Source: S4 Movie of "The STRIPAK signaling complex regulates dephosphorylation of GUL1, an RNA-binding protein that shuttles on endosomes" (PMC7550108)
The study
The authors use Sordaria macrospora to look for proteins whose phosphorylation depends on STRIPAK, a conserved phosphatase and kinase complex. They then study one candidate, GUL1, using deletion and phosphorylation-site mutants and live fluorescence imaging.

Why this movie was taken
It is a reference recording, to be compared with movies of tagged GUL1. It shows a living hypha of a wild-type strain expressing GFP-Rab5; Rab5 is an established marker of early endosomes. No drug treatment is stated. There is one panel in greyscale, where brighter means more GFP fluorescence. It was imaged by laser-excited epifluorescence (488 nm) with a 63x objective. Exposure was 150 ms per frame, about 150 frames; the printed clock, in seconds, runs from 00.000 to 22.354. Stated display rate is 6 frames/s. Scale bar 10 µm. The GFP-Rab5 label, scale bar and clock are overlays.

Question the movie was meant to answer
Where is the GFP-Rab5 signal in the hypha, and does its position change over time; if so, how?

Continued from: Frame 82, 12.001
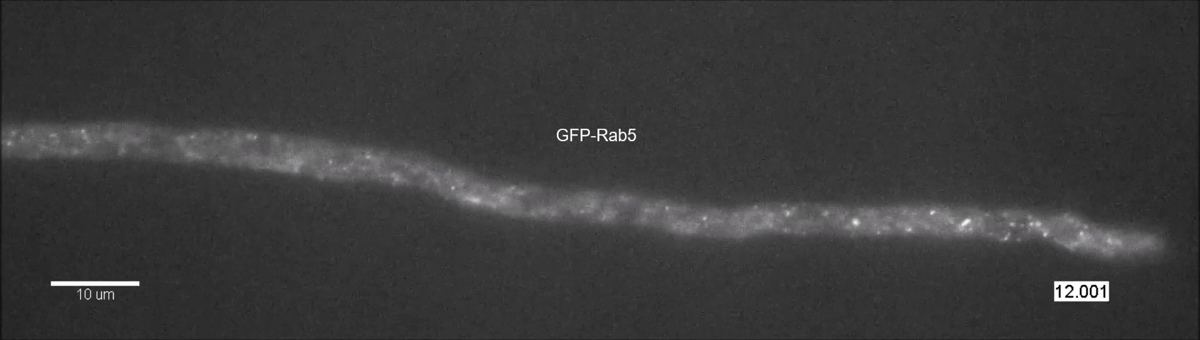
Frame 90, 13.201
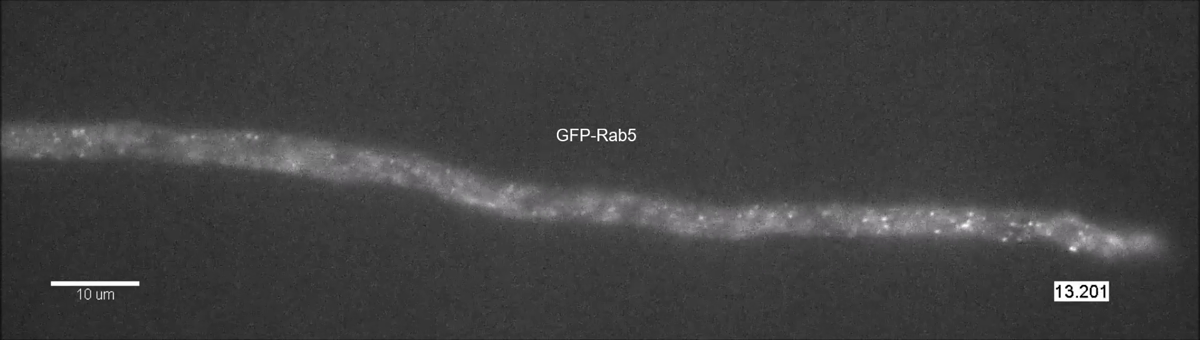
GFP-Rab5 endosomes travel both ways at once in the subapical cytoplasm, close enough together to compare directly. The brightest endosome, paused since the start, stretches toward the apex and by 13.05 s has separated into a trailing punctum and a leading one, which ends almost 3 µm tipward. It may have been two endosomes in contact, or one pulled out and divided by opposing motors.

Meanwhile a punctum leaves the rearward end of the oblique rod and runs about 2 µm rearward in 0.75 s. Another edge endosome runs nearly 3 µm rearward in just over 1 s, ending beside the tipward runner. Behind the bend, the endosome that had set off tipward advances 2.7 µm in about 1 s, then parks. All four average roughly 2.5 µm/s, while the anchored edge endosome stays put, so flow cannot explain them. Kinesin-3 and dynein are likely but unseen.

The departure, and the rod's later irregular outline, favour a cluster over one elongated endosome. A bright edge punctum appears near the shoulder without a secure path.

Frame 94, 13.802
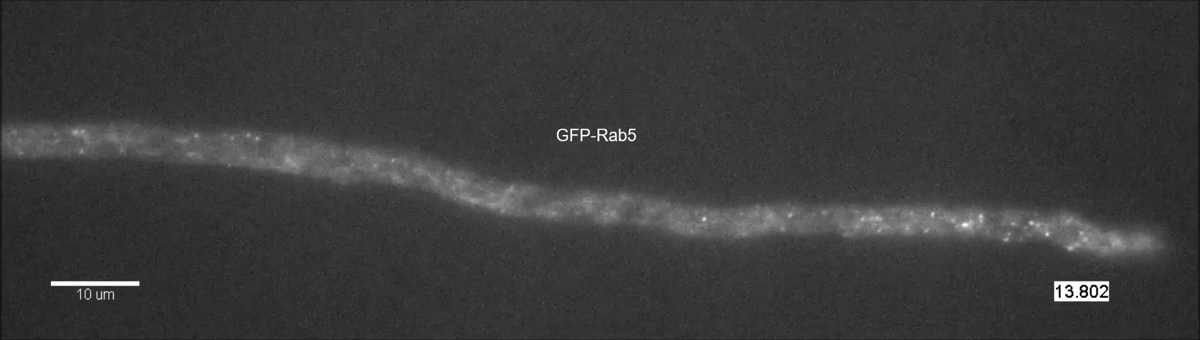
The Rab5 endosome that left the rearward end of the rod keeps running rearward along the cell edge, while its close neighbours pause. It moves about 1.2 µm farther from the apex in 0.6 s, slowing a little near the middle and then stepping on, at about 2 µm/s. It is now more than 3 µm from the rod after about 1.4 s. An endosome almost opposite it, on the other edge, does not shift, so the movement is not cytoplasmic flow. A motor that briefly stalls and re-engages is a plausible explanation.

In the oldest part of the hypha in view, another endosome runs rearward by about 1.8 µm at 3 µm/s, so transport is not confined to the region near the apex. Behind the former brightest endosome's leading part, a punctum slides roughly 0.8 µm rearward toward a stationary neighbour, and faint signal fills the gap. Both ends stay distinguishable, so fusion is not shown.

The bright edge punctum near the shoulder dims in place, and one near the bend brightens in place, probably through focus changes. No new tipward run is clear.

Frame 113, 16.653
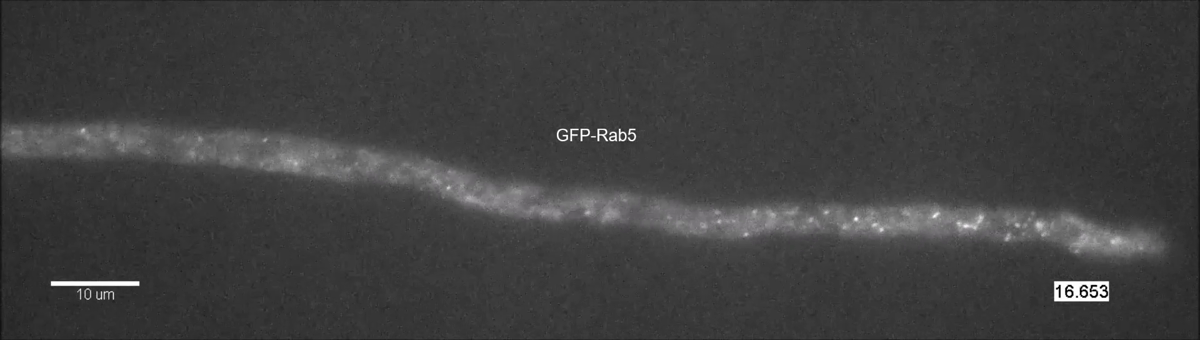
Long-distance Rab5 transport is plain in this interval. The endosome from the rod continues rearward from near its last position for another 6 µm, pausing briefly beside others; it is by now over 9 µm from the rod after about 4 s. Farther back, a second endosome sets off at about 14.5 s and runs roughly 7 µm rearward at more than 3 µm/s, passing stationary puncta. Others go tipward: one covers 4 µm between 14.4 and 15.45 s and then parks, and another runs about 3 µm and joins a paused endosome behind the brightest subapical group by 16.4 s. The rod's runner and this tipward one set out from nearly the same place, so tracks for both directions lie close together.

Clusters also gather. At the shoulder, two paused endosomes about 2 µm apart draw slowly together, and the brightest subapical group forms an angled chain about 2 µm long; fusion is not resolved. The anchored edge endosome barely shifts, so flow is not moving them. The foremost signal brightens, and a dim punctum appears about 2 µm behind the very tip near 16.2 s, so endosomes are scarce there but not absent.

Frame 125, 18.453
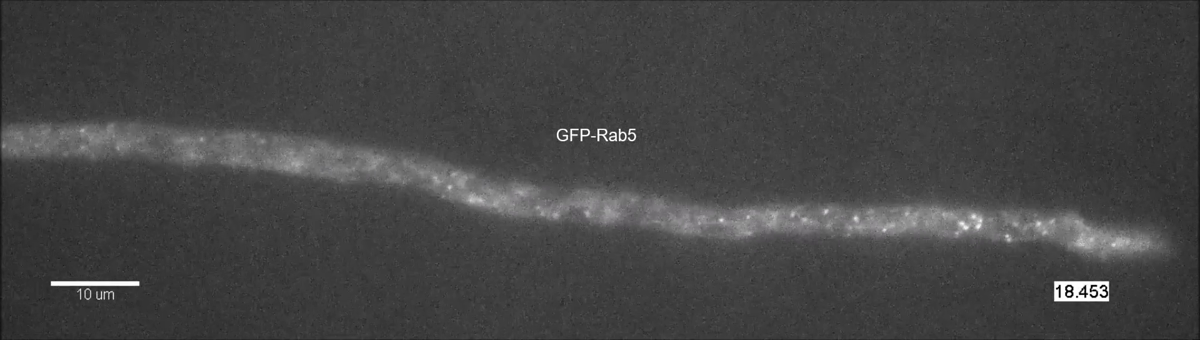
Two Rab5 endosomes extend their long rearward runs while clusters near the apex loosen. The one from the rod travels nearly 5 µm farther, merging in view with a bright stationary endosome at about 17.3 s and reappearing beyond it by 17.6 s, which is passing and not fusion. It fades near 18.3 s, about 14 µm from the rod after nearly 6 s. The other covers another 5 µm at close to 3 µm/s.

In the brightest subapical group, a gap opens by about 17.4 s between its rearward and tipward parts. A newcomer runs almost 5 µm tipward from just behind the group in about 1 s, passes its rearward part and joins the tipward part near 17.85 s. At 18.45 s four or five puncta are separate within roughly 2.5–3 µm, so members arrive as well as loosen. The shoulder cluster also spreads into two main puncta. Both changes fit reversible docking or opposing motor forces and argue against complete, stable fusion; rotation or focus changes could contribute.

The anchored edge endosome stays put while its oblique rod shape gains a close neighbour.

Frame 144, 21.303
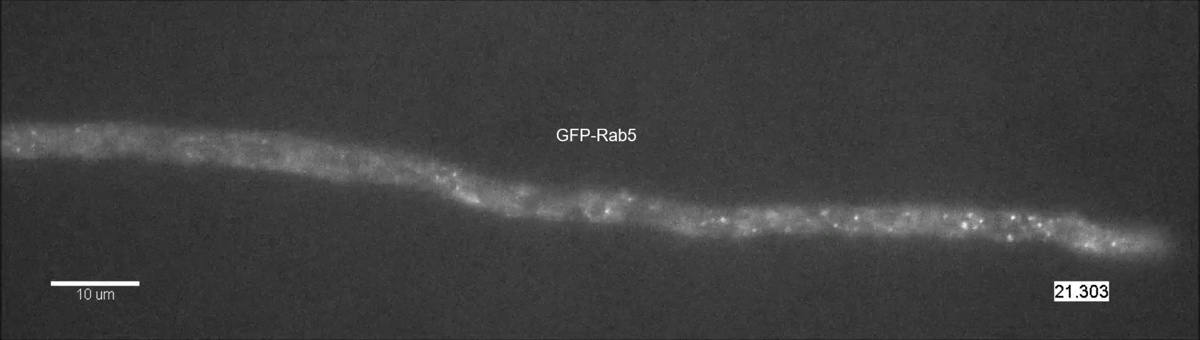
The second long rearward Rab5 run ends here with a clear stop. The endosome crosses about 6 µm in the first 1.9 s, dim at times and bright by 19.95 s, then halts at about 20.4 s beside Rab5-rich cytoplasm between the bend and the subapical region, and holds within about 0.2 µm for 0.9 s. In all it travelled roughly 18 µm in under 6 s, near 3 µm/s, so early endosomes move over long distances in this hypha. It parks next to a rounded dark area, probably a nucleus or vacuole that excludes endosomes; another punctum appears tipward of it at 20.4 s and also stays. Organelle crowding, tethering or motor detachment could set where endosomes stop.

Tipward movement continues ahead of the subapical cluster. One endosome advances about 1.4 µm between 18.75 and 19.65 s, and from about 20.5 s another moves along the opposite edge from the anchored endosome for 2–3 µm, standing out brightly by 21.15 s. The loosened cluster and the anchored edge endosome keep their places, which argues against bulk flow and shows again that pausing lasts seconds.

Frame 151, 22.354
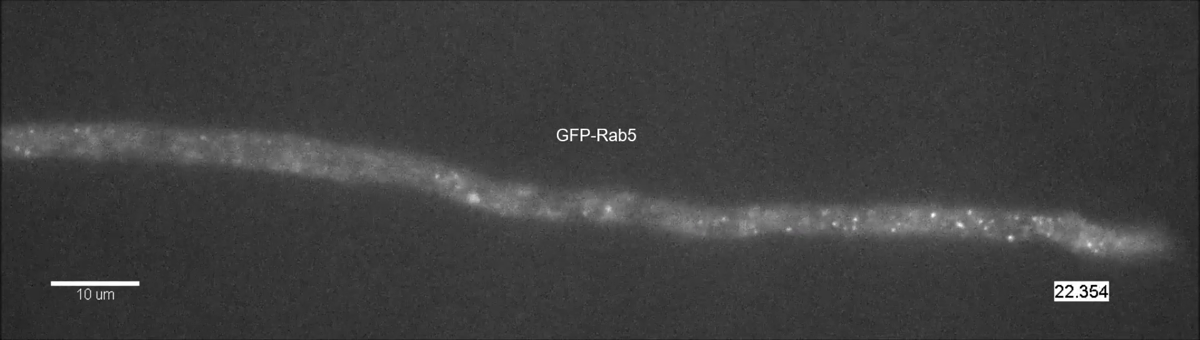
Rab5 endosomes end the movie still moving both ways. One punctum just behind the brightest subapical cluster slides about 1 µm rearward by 21.75 s, near 2 µm/s, then creeps only about 0.3 µm more and brightens, as if its motor stalled or it became tethered. Tipward of the cluster, the endosome that had been advancing steps about 0.7 µm farther toward the apex in 0.3 s, approaching two paused neighbours; the signal then forms a faint arch, so its final position is uncertain. The cluster's brightest member stretches obliquely and shifts about 0.5 µm rearward, while the anchored edge endosome stays put, again excluding flow.

The endosome beside the dark area remains parked, confirming that its long run has ended.

Over 22 s, GFP-Rab5 marks puncta along the hypha but hardly any at the extreme apex. They alternate pauses with runs in both directions, most of a few micrometres and some beyond 10 µm, probably on microtubules, which are not visible here.

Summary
In this hypha, many early endosomes carrying GFP-Rab5 stay paused or confined for seconds, while others run along the hypha in both directions from start to end. In other filamentous fungi, kinesin-3 and dynein drive such runs along microtubules [PMC4148197]; neither tracks nor motors are visible here. At 0 s, puncta populate the whole visible stretch, but the last 4–5 µm at the apex shows mainly diffuse signal. Within the first second, endosomes already run 2–2.5 µm rearward, and from 1.65 to 4 s one travels over 8 µm tipward behind the bend; it probably continues into the bend and parks by 5.4 s. Between 5.5 and 7.2 s another runs about 6 µm rearward from the shoulder. Around 12–13.2 s neighbouring endosomes travel both ways at about 2.5 µm/s while one on the cell edge stays put, so flow cannot explain them. The two longest runs are rearward: about 14 µm from the subapical cluster (12.3–18.3 s) and about 18 µm farther back (14.5–20.4 s), the second ending in a stop. Clusters near the apex gather and loosen meanwhile.

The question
The movie answers this well. Location: GFP-Rab5 marks scattered puncta throughout the hypha above a diffuse haze, and the extreme apex is largely free of them, apart from a dim punctum about 2 µm from the tip near 16.2–16.8 s. Position does change: at least ten runs can be followed in each direction, mostly 1–6 µm and some more than 10 µm, at roughly 2–4 µm/s, among endosomes that stay nearly fixed. Runners pass stationary endosomes and then stop, so transport is directed, bidirectional and intermittent. Crossing or fading endosomes make some identities probable and not certain, and focus changes mimic arrivals and losses. Motor identity and microtubule dependence cannot be read from this movie.

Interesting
1. The apex advances about 1 µm between 0 and 22.4 s, yet discrete endosomes hardly fill it. Endosomes may turn around or be excluded behind the growth zone. I am moderately sure of the advance, given the blurred edge, and less sure of the exclusion. Confocal imaging with a plasma-membrane dye and a microtubule marker would test both.

2. Subapical endosome clusters change shape, release a long-distance runner (12.3 s) and receive another (17.85 s), so they may act as stations where endosomes dock and leave. In *Neurospora*, Rab7-marked prevacuolar compartments of 1–3 µm also change shape quickly, perhaps as vesicles join and leave [PMC10124863]; whether these clusters are related is a guess. Confidence is good for the departure and moderate for docking, because overlap in depth looks similar. Fast volumetric imaging with Rab5 and Rab7 together would help.

3. The two longest runs are rearward, and one endosome ends its run beside a dark area where it stays parked (20.4–22.4 s), while others near the cell edge never leave. Runs may end where tracks end or where endosomes meet tethers. Confidence is high for the run and stop, low for the cause. Nuclear, vacuolar and microtubule markers, dynein and kinesin-3 mutants, and microtubule depolymerisation would test this.

